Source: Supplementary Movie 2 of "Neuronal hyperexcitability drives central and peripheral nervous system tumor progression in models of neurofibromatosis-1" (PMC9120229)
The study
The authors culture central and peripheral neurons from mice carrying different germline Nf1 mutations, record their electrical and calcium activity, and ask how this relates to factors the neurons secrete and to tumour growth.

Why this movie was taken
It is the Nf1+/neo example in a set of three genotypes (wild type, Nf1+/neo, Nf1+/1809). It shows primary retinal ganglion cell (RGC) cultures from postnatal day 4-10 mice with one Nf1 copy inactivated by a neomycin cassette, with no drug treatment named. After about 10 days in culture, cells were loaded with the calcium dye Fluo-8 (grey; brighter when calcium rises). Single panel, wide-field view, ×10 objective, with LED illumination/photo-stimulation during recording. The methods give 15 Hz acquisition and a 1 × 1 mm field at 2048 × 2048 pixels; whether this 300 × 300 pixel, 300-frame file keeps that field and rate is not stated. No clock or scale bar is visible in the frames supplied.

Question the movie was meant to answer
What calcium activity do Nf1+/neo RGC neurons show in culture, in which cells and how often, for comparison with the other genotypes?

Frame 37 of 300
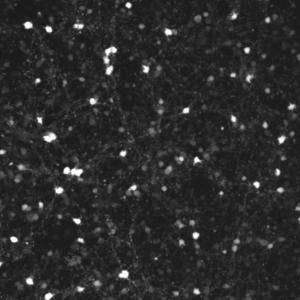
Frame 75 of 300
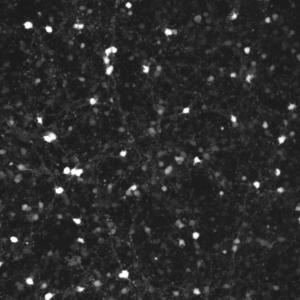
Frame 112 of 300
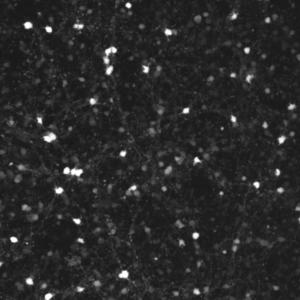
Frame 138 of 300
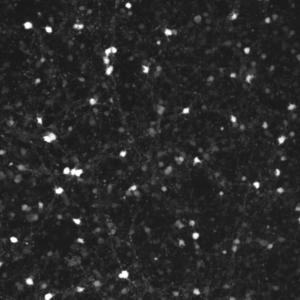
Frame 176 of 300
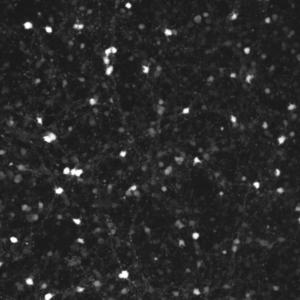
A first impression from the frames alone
One group speeds up while another in the same field keeps a nearly fixed period. Seen: the first group's peaks (near 34, 85, 131, 169, 207, 244, 273) draw together, with successive gaps shrinking from about 51 to about 29 frames. The lower-half and bottom-edge somata crest near 62, 116, 175, 233 and 286, staying close to 57 frames. The two begin at similar periods in roughly opposite phase and then slip past each other. Inference: a dish-wide influence such as warming, light dose, bleaching or bath drift would have to act selectively, so the quickening more probably belongs to the first group's cells or inputs. It also argues against strong coupling between the two rhythms.

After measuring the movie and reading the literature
One cell group quickens while another keeps time
In one dish of mutant retinal neurons, four far-apart cells flash calcium together at ever shorter intervals while twelve others keep a steady beat, and most of the quickening flashes coincide with one or other of two further groups.

What cannot be tested here comes first: there is no drug step, dark interval or second light level within this movie, so cause and coupling are inferred.

The observation holds. Four of four somata scattered across the field brighten together seven times, with gaps falling from 55 to 32 frames, and an eighth rise begins near frame 290. Twelve other somata keep gaps of about 53-60 frames. The rhythms slip past one another with no excess coincidence. Frames are not duplicated, drift is at most 0.3 pixel and brightness falls smoothly by 12%. The trend is nevertheless short: allowing for the 15 multi-cell clusters examined in five untreated dishes, it reaches only p=0.05.

The interpretation is partly right. A uniform dish-wide influence cannot explain a trend in one group and none in another. But the quickening group is not shown to act alone. Two further groups fire more rarely, and five of the seven beats fall within three frames of one or the other, in alternation. The first two beats do not. This was noticed after the fact; p is below 0.003 for windows up to four frames, 0.014 if both groups are shifted together, and 0.25 for a wide window. One later check favoured it: the unfinished eighth beat arrived with the group whose turn it was, though three to five frames apart. One partner group also shortens its gaps, 88 to 75 to 70, but that is only three gaps.

The quickening group's transients shrink to 40% and narrow by half. Burst width follows the preceding silent gap after detrending, and amplitude does not predict the following one. That fits recovery-limited bursting as described for developing networks, retina included (PMC5649201), on six points.

Of four other untreated dishes, one Nf1+/neo movie has a five-cell cluster that clearly quickens while its other two clusters do not; an Nf1+/1809 movie is suggestive; the main wild-type cluster and that of another Nf1+/neo dish do not. So the effect follows neither illumination alone nor genotype. A selective action of light and plain chance drift remain the main rivals.

The paper reduces these recordings to events per minute and single example traces (Figs 2, 3, 5), with no passage found on grouped rhythms. Coexisting, partly coupled assemblies are known from engineered cultures (PMC3010988, PMC4175468). This is a new case of a known kind, seen for seven full beats in one dish. Its practical point, if it recurs, is that neurons of one group are not independent samples.

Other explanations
1. Light dose, phototoxicity, warming or dye loss acting on susceptible cells. About 22%. For: G1 amplitude drops most as it speeds (to 0.40, against 0.70 in five steady cells); 0.1 mW is applied throughout recording. Against: 12 steady cells in the same light and the main clusters of Movies 1 and 4 do not speed; Movie 6's cluster speeds at amplitude 0.86. Not excluded: no dark interval, light onset unknown.
2. Chance drift of noisy oscillators, with coincidence by selection. About 18%, raised because the corrected p is 0.05 and 13 of 15 clusters do not quicken strongly. Against: gaps fall nearly monotonically, amplitude and width fall too, a second dish shows it, and the eighth beat fits.
3. Melanopsin ganglion cells, gap-junction coupled, ramping up in blue light. About 3%. For: a few scattered cells; such coupling is reported (abstract opening of PMC3146487). Against: no marker; other groups share onsets.
4. Imaging artefact. Under 2%: checks.

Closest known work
Nearest, PMC5649201 (passages read): reviews episodic activity in developing networks including retina and spinal cord cultures; episode duration correlates with the preceding interval, not the following one, attributed to synaptic depression. Same: G1's width-preceding gap relation. Left as new: selective quickening beside a steady group in one field.
PMC3010988 (passages read): two coupled clusters show mutual and individual bursts. Same: partial sharing of bursts. Left as new: intermingled groups in an unpatterned dish, drift, alternating sharing with two groups.
PMC4175468 (passages read): modular hippocampal cultures with higher intra- than inter-cluster correlation; compartments imposed.
PMC5808224 (passages read): model; adaptation alone can set network-burst intervals.
PMC7642238 (passages read): blue-light phototoxicity of standard media; supports rival 1 only as a possibility.
PMC3146487 (abstract opening only, not opened): coupling of melanopsin ganglion cells.

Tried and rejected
Field-wide acceleration: rejected, 12 of 12 steady cells show no trend. Coupling of G1 to the steady group: no excess coincidence (p=0.58 and 1.0). Rule that burst amplitude sets the next interval (raw r=0.99, detrended 0.94): rejected, since the interval includes the burst's own width; against the following silent gap the detrended r is 0.00, and Movie 6 gives -0.32. Uncorrected p for the trend (0.005): replaced by 0.05 after allowing for 15 clusters. Genotype link: not testable; of three Nf1+/neo dishes, one cluster each in two quickens and none in the third; one WT dish.

